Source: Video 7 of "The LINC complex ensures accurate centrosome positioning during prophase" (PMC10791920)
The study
The authors film human cells entering mitosis and ask whether external cues or the nucleus guide where the two centrosomes sit before the nuclear envelope becomes permeable. They track centrosomes, nucleus and cell outline in 3D.

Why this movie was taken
It shows one RPE-1 cell (untransformed, near-diploid human line) expressing DN-KASH, a dominant-negative construct designed to stop endogenous nesprins binding SUN proteins in the nuclear envelope. A companion movie shows the control construct, ΔPPPL-KASH, which cannot bind SUN proteins. The cell is on a non-patterned, fibronectin-coated coverslip. Tubulin-GFP is grey (microtubules, also used to follow centrosomes), DN-KASH-mCherry cyan, and SiR-DNA magenta (DNA); colours overlap in the merge. The large panel is the top view; the right and bottom strips are lateral projections. Spinning-disc confocal, 17 planes 0.5 µm apart, one frame every 20 s. The clock is min:sec, from -05:20 to 02:40; zero is nuclear envelope permeabilization. Scale bar 10 µm (the caption says mm, apparently a typo).

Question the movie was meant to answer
How do the centrosomes behave relative to each other and to the nucleus as a DN-KASH-expressing cell enters mitosis?

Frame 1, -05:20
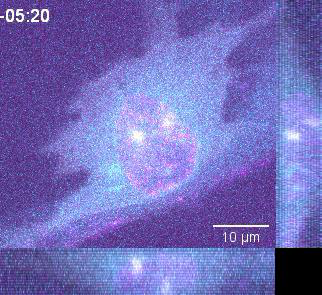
As a cell enters mitosis, its two centrosomes move apart and nucleate more microtubules, preparing to build a spindle once the nuclear envelope becomes permeable. In other work, kinesin-5 pushes the centrosomes apart, while dynein anchored on the nuclear envelope, partly at nuclear pores, holds them against the nucleus. LINC complexes add a second connection: SUN proteins in the inner nuclear membrane bind the KASH domains of nesprins in the outer membrane, and nesprins link to actin and microtubule motors. DN-KASH should occupy SUN and displace endogenous nesprins, so this cell tests whether centrosomes still find their place on the nucleus without that link.

The cell is in prophase, 5 min 20 s before permeabilization. SiR-DNA is patchy and enriched at the nuclear periphery, consistent with condensing chromatin, and tubulin is dimmer over the nucleus, as expected if the envelope still excludes it. The cell keeps long extensions, so rounding is incomplete. The centrosomes have already separated, about 6 µm apart in the top view, and the lateral projections place them at different heights, probably on opposite faces of the nucleus. They therefore still appear close to the nucleus. DN-KASH is diffuse with a juxtanuclear patch, probably excess protein in internal membranes.

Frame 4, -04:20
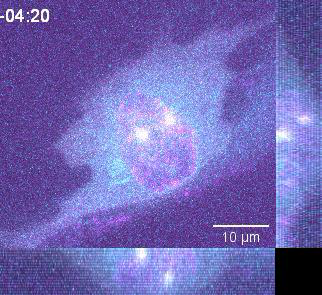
The cell is poised in prophase, with its centrosomes holding their places on the nucleus and its main protrusion still spread, so neither rounding nor centrosome separation advances clearly over this minute. The extension at the upper margin fades and the cell outline shrinks within the first 20 s, just as both centrosomes jump about 2 µm toward the coverslip side of the imaged volume. A focus shift that drops the thin, flat cell base out of view explains this better than real retraction; from -05:00 on, the tip of the protrusion beside the nucleus stays where it is. In other cells, rounding begins as focal adhesions disassemble and cortical contractility rises, but that is not clearly seen here yet.

The centrosomes remain roughly 7 µm apart in 3D, about 4 µm of it in height, and the line between them keeps its direction. The brighter one lies on the coverslip-facing side of the nucleus. The other sits in a clearer notch of the nuclear outline, which supports close apposition despite DN-KASH. Dynein recruited through nuclear pores could provide that hold independently of nesprins, although residual LINC complexes cannot be excluded. Tubulin remains dimmer inside the nucleus and SiR-DNA still marks its rim, so the envelope appears intact.

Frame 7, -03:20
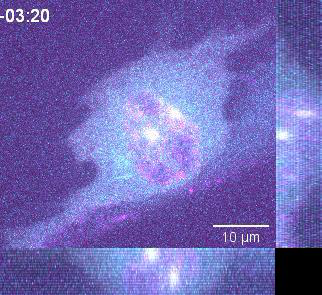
The centrosome pair begins to reorient on the nucleus without changing its spacing, while the cell starts to withdraw its margin. From about -04:00 the axis between the centrosomes swings steadily, by roughly 15° in the top view, while the chromatin pattern turns by only a few degrees, so in-plane rotation of the nucleus does not account for it. The coverslip-side centrosome moves nearly 2 µm and its partner about 1.5 µm, against about 1 µm for the nucleus; part of this is carriage with the nucleus, and the rest could be sliding along the envelope, probably by envelope-bound dynein. They stay about 7 µm apart in 3D, still at different heights. The microtubule signal at the nuclear-edge centrosome stretches along the nucleus, which could reflect growing microtubules there.

The blunt protrusion beside the nucleus draws in by about 2 µm and its flank becomes concave, yet the long extensions at both ends remain, probably because some adhesions there have not let go.

SiR-DNA has become coarser, with darker gaps between patches, as expected for condensing chromosomes. Tubulin remains low in parts of the nucleus, so there is no sign of permeabilization yet.

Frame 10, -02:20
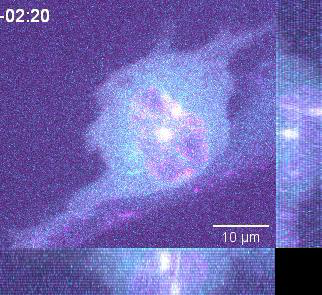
The centrosome pair keeps reorienting around the nucleus while holding its spacing, so the change is in the direction of the future spindle axis rather than further separation. The two remain about 6.5 to 7 µm apart in 3D, but their top-view distance falls from nearly 6 to about 4.7 µm as their height difference grows. The axis swings progressively, by roughly 20°, becoming steeper. The nuclear-edge centrosome, on the side away from the coverslip, nears the edge of the imaged volume, so height is less certain.

The nucleus moves about 1.4 µm, whereas the coverslip-side centrosome travels over 2 µm and its partner only about 0.6 µm, so being carried along cannot explain everything. The chromatin pattern shifts but turns by no more than a few degrees, which rules out in-plane nuclear rotation as the main cause. Sliding driven by envelope-bound dynein is a plausible alternative; rolling of the nucleus out of the plane is not excluded. The nuclear-edge centrosome still sits in an indentation, supporting continued contact despite DN-KASH.

The blunt protrusion retracts another 3 µm, leaving a rounder cell body with its long extensions. A fine strand shows at the upper margin, where the broad extension lay at the start, probably a retraction fibre returning to view as focus drifts back. Tubulin is still low in parts of the nucleus, with no sign of permeabilization.

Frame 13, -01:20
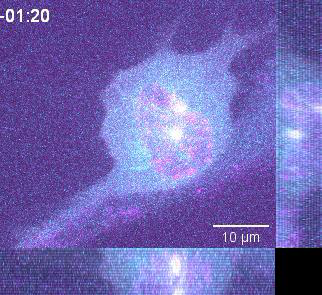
The centrosome pair keeps its top-view spacing, about 4.7 µm, while its axis turns more slowly, by roughly 10 to 15° in the top view. The nuclear-edge centrosome now lies at the limit of the imaged volume, so its height is a minimum: the pair is at least about 6.5 µm apart in 3D, and whether the axis still steepens cannot be told. The coverslip-side centrosome again moves farther, steadily covering about 2 µm, against roughly 1 µm for its partner and for the nucleus. Some of this is carriage with the nucleus; because the chromatin pattern hardly turns in the plane, the excess is more likely sliding along the envelope, with out-of-plane rolling still possible. The partner remains in its notch, so close apposition persists despite DN-KASH.

The cell withdraws its margin opposite this movement by nearly 3 µm, fastest at first, and the long extensions thin, consistent with continued loss of adhesion under cortical tension.

SiR-DNA looks more granular, and the tubulin-poor area beside the nuclear rim becomes less distinct. Chromatin rearrangement or nucleolar disassembly could explain this; a poor patch persists in the upper nucleus, so permeabilization is not evident.

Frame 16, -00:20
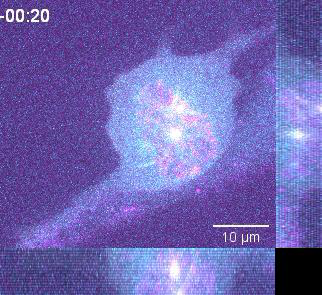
The centrosomes have now nearly stopped moving, so the cell reaches the last moments before permeabilization with its two poles already placed on the nucleus. They stay about 4.6 µm apart in the top view and at least 6 µm in 3D, and each shifts only a few tenths of a micrometre sideways. The earlier reorientation has largely ended. The lateral views show a slightly smaller height difference, but the centrosome at the volume edge makes that unreliable.

The nuclear-edge centrosome keeps its notch, with tubulin streaks fanning out along the indentation. These are probably astral microtubules pressing on or pulling along the envelope, a hold that persists despite DN-KASH.

The chromatin advances only about 0.5 µm while the opposite cell margin withdraws by about 1 µm and the upper extension narrows, so rounding continues. SiR-DNA forms more distinct clumps, consistent with further condensation. The tubulin-poor patch in the upper nucleus keeps its contrast through -00:40 and loses about half of it by -00:20, which could be early leakage or chromatin rearrangement; one noisy frame cannot decide.

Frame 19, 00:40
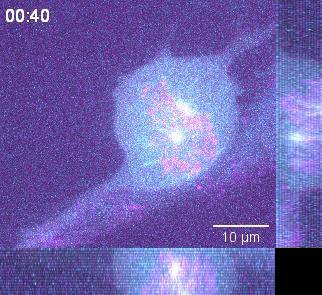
The cell has passed nuclear envelope permeabilization, so microtubules can now reach the chromosomes and spindle assembly can begin. By the clock this happens at 00:00; the tubulin-poor patch in the upper nucleus reaches the brightness of the cytoplasm by 00:20, and the nuclear outline becomes harder to follow. Coming straight after the fading at -00:20, this supports that fading as early leakage, without proving it. SiR-DNA gathers into coarser clumps, with a gap near the coverslip-side centrosome.

The centrosomes stay on their respective sides of the chromatin. Their top-view distance grows modestly, from about 4.6 to 5.4 µm, as the nuclear-edge one shifts about 1 µm and its partner about half as much. The nuclear-edge one broadens into a streak along the chromatin, and a lateral view shows tubulin signal extending from it toward the chromosomes. These are probably early spindle microtubules, with kinesin-5 sliding a plausible cause of the separation.

The margin smooths and draws in by a little over 1 µm, so rounding continues, although the long extensions persist.

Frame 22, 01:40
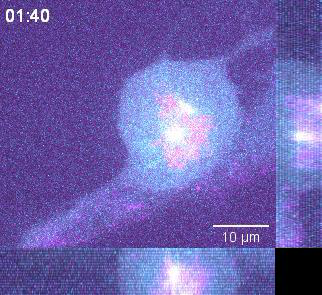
The spindle is now engaging the chromosomes: they gather around the microtubules while the poles stay put, so this is prometaphase assembly rather than further pole separation. The SiR-DNA region shrinks from about 17 to 14 µm along its length, slightly at first and mostly after 01:00; the last outlying clump at its upper end, still separate at 01:20, is drawn in by 01:40. The clumps merge and partly encircle the coverslip-side centrosome in the top view. Microtubule capture with dynein-driven transport probably contributes. In other human cells, chromosomes also move inward without microtubules, as a LINC-dependent actomyosin network on envelope remnants contracts, while chromosome volume itself hardly changes [PMC6634967]; DN-KASH should weaken that contraction.

The centrosomes remain just over 5 µm apart in the top view, with little net turning, so their separation has paused. Tubulin brightens and spreads around the coverslip-side one, and a lateral view shows it extending into the chromatin, consistent with a growing spindle seen along a steep axis. Its partner still lies at the imaged volume's edge, so 3D length is uncertain.

The fine upper strand shortens and one margin draws in by under 1 µm, so rounding is slowing.

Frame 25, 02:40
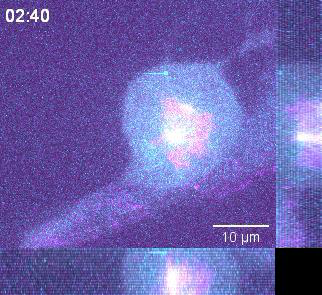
The spindle is building up between poles that hardly move, so this last minute strengthens its microtubule connections to the chromosomes rather than separating the poles further. The centrosomes stay about 5 µm apart in the top view. Tubulin spreads from the coverslip-side centrosome toward its partner, and the lateral streak lengthens through the chromatin toward the edge of the volume, consistent with growing microtubule bundles along a steep spindle axis. SiR-DNA shortens only by about 1 µm and stays in uneven clumps around this region, so the cell is still in prometaphase, without a clear metaphase plate.

The cell body shifts its flanks about 1 µm in the same direction while the poles barely follow, and its upper-side extension fades near the body, consistent with continued release.

Overall, this DN-KASH cell kept its centrosomes close to the nucleus and, as far as the lateral views resolve, on opposite sides of it before permeabilization. That suggests nesprin links were not essential here. It fits a brief report, from unpublished data, that displacing nesprins disturbs the nucleus-centrosome link much less than losing dynein [PMC2850381], but one cell cannot exclude subtler defects.

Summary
Before a spindle can form, the cell must place two centrosomes around its nucleus and then let their microtubules reach the chromosomes. At -05:20 this cell already has separated centrosomes, about 7 µm apart in 3D, close to the nucleus and at different heights. Little changes until about -04:00; the abrupt loss of an extension after the first frame coincides with a focus shift. From then to -01:20 the pair keeps roughly its spacing while its axis turns and steepens. The coverslip-side centrosome moves farther than both the nucleus and its partner, which stays in a nuclear notch. Dynein at nuclear pores could hold them there without nesprins. Meanwhile the cell withdraws its flank and rounds up, and SiR-DNA coarsens. Movement nearly stops by -00:20. The last tubulin-poor nuclear patch fades between -00:40 and 00:20, around the permeabilization set at 00:00. The poles then part slightly in the top view and hold position while SiR-DNA gathers around growing microtubules, mostly after 01:00. At 02:40 the cell is still in prometaphase, with a steep early spindle.

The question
The movie answers this partly. The centrosomes remain separated but reorient: their top-view distance falls from about 6 to 4.7 µm (-05:20 to -01:20), and their height difference grows until one reaches the edge of the imaged volume near -02:20, so this is mostly tilting rather than coming together. Relative to the nucleus, both stay close, one in a notch and the other on the coverslip-facing side. Opposite faces are likely but unproven, because of the volume edge and blurred lateral views. Complete detachment did not occur. The ΔPPPL-KASH companion cell behaves alike: its top-view distance shrinks to about 4 µm by -01:00 while the heights diverge to about 6 µm, and its centrosomes also sit in nuclear notches. So nothing here points to a DN-KASH effect, but one cell each cannot exclude one. In other cells, nesprin displacement was briefly reported to disturb this link mildly [PMC2850381], whereas blocking the nesprin-2–FHOD1–actin connection mispositioned centrosomes [PMC7262599]. Many cells and confirmed nesprin loss are needed.

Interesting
1. One centrosome travels about 7 µm in the top view by -01:20, against roughly 3 µm for its partner and just under 4 µm for the nucleus. The axis swings by about 50° while the chromatin pattern turns by only a few degrees, so in-plane nuclear rotation is not the cause. Unequal sliding is likelier; out-of-plane rolling remains possible. Tracking pore landmarks in 3D would separate these; blocking pore-bound dynein (BicD2 or CENP-F depletion) would test the motor, since SUN1/2 depletion is itself reported to remove envelope dynein [PMC8014196].

2. The nucleus retains a notch at one centrosome until permeabilization. Microtubule forces may indent the envelope there, though a pre-existing fold is possible. The companion cell deepens similar notches at both centrosomes, so they are not special to DN-KASH. A lamin or nuclear-pore marker, with brief nocodazole treatment or dynein inhibition, could distinguish these.

3. Nucleus and centrosomes drift away from the strongly retracting flank. Cortical contraction or cytoplasmic flow could carry them despite impaired nesprin links. The association is visible, causation is a guess, and whole-cell drift may contribute. Local laser release of adhesions or ROCK inhibition, with fixed substrate markers, would test it.

